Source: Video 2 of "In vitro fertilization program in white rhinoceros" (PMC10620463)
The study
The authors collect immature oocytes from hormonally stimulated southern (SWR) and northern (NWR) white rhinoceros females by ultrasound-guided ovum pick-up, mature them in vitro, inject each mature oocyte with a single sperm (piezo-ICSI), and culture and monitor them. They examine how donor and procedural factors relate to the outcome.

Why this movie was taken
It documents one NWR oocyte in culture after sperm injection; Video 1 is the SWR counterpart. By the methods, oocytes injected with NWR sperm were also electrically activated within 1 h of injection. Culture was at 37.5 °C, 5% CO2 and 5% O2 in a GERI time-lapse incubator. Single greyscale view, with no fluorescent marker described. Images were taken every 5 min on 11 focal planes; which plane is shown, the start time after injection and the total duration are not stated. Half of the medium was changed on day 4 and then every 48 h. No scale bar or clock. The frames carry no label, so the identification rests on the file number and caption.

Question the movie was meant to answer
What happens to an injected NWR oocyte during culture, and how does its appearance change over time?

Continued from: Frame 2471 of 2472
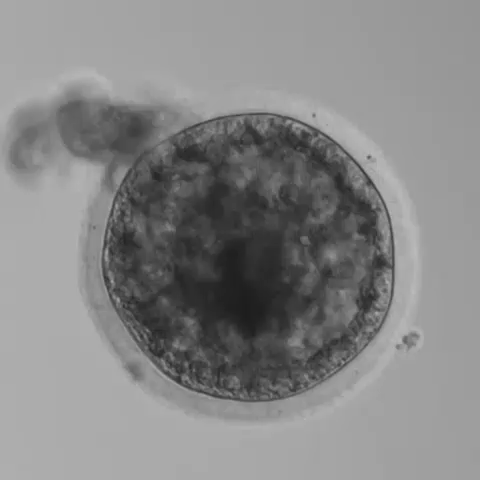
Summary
This injected egg divided on maternal stores, compacted, then pumped fluid into a cavity, becoming a blastocyst. Times assume one 5-min image per frame, counted from movie start. Abrupt focus changes at about 4.0 and 6.0 d, matching the medium changes on day 4 and 48 h later, support this clock.

The egg stayed undivided for about a day, then furrowed beside a probable polar body (by frame 311, ~26 h). Its two cells divided about 100 min apart near 38-40 h, giving about four unequal cells. After a pause of about two days, the large cells divided again (~3.7-3.8 d), giving at least five by frame 1241. Many smaller cells were starting to compact by 1551 (~5.4 d), and a tight morula had formed before 1756 (~6.1 d), with several bodies excluded. A cavity opened by 1831 (~6.4 d). Earlier rhinoceros embryos compacted at 7-9 d and blastulated at 9-12 d (PMC6031672), so this one was quicker.

The blastocyst then repeatedly shrank and refilled, about 2-4.5 h apart at first and later every 1-2.5 h, collapsing most strongly at 2161 (~7.5 d). Junctional leaks, actomyosin contraction and Na⁺/K⁺-ATPase pumping probably drive this, as in other mammals. By 2471 (~8.6 d) the embryo was about a quarter wider than the original egg, within a thinner zona. A cell-like strand lay outside, but the main embryo had not hatched.

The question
The movie answers this partly. It clearly shows that this oocyte developed to an expanding blastocyst. Its appearance changed from one dark, clumped cell (frame 1) to unequal blastomeres (621–1241), a compacting mass (1551), a cavitated embryo (1831, 2101) and a pulsing blastocyst with a granular, trophectoderm-like rim (2411, 2471).

It does not show fertilization: no pronuclei or confirmed second polar body could be identified, and electrical activation can produce parthenotes that cavitate. Inner cell mass, ploidy and viability also remain unknown. One focal plane and lipid-rich cytoplasm hide much of the interior. The SWR embryo in Video 1 also began to furrow at about 26 h, pulsed and ended unhatched, but one embryo of each cannot show what is typical or how the subspecies differ.

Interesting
1. Cell-like material appeared at the zona abruptly at frame 1841, as the blastocyst first peaked in width, and became a long attached strand by 2356. It lies about a quarter-turn from the polar-body pocket, as the piezo hole would in standard injection. Trophectoderm or excluded cells may be herniating while the embryo remains trapped. Attachment is fairly certain; the channel is not. Trace it through all 11 planes, mark the injection site, and stain nuclei and CDX2 in surplus SWR or horse embryos.

2. The blastocyst pulsed irregularly, often recovering much of its width within about 25 min. The zona sometimes recoiled with mild shrinkage but kept its expanded shape after collapse. Pulsing could regulate pressure, aid hatching or signal leaky junctions. Volume change is well supported, its mechanism is not. Combine volume and zona tracking with ouabain or blebbistatin and junction-permeability dyes in horse embryos.

3. Rounded bodies were left out at compaction (1551–1756) after uneven cleavages. The embryo may exclude abnormal cells, or simply fragment. Exclusion is likely; its cause is a guess. Compare DNA content and karyotype of excluded bodies and embryo by single-cell sequencing, and track chromosomes live in a model species.

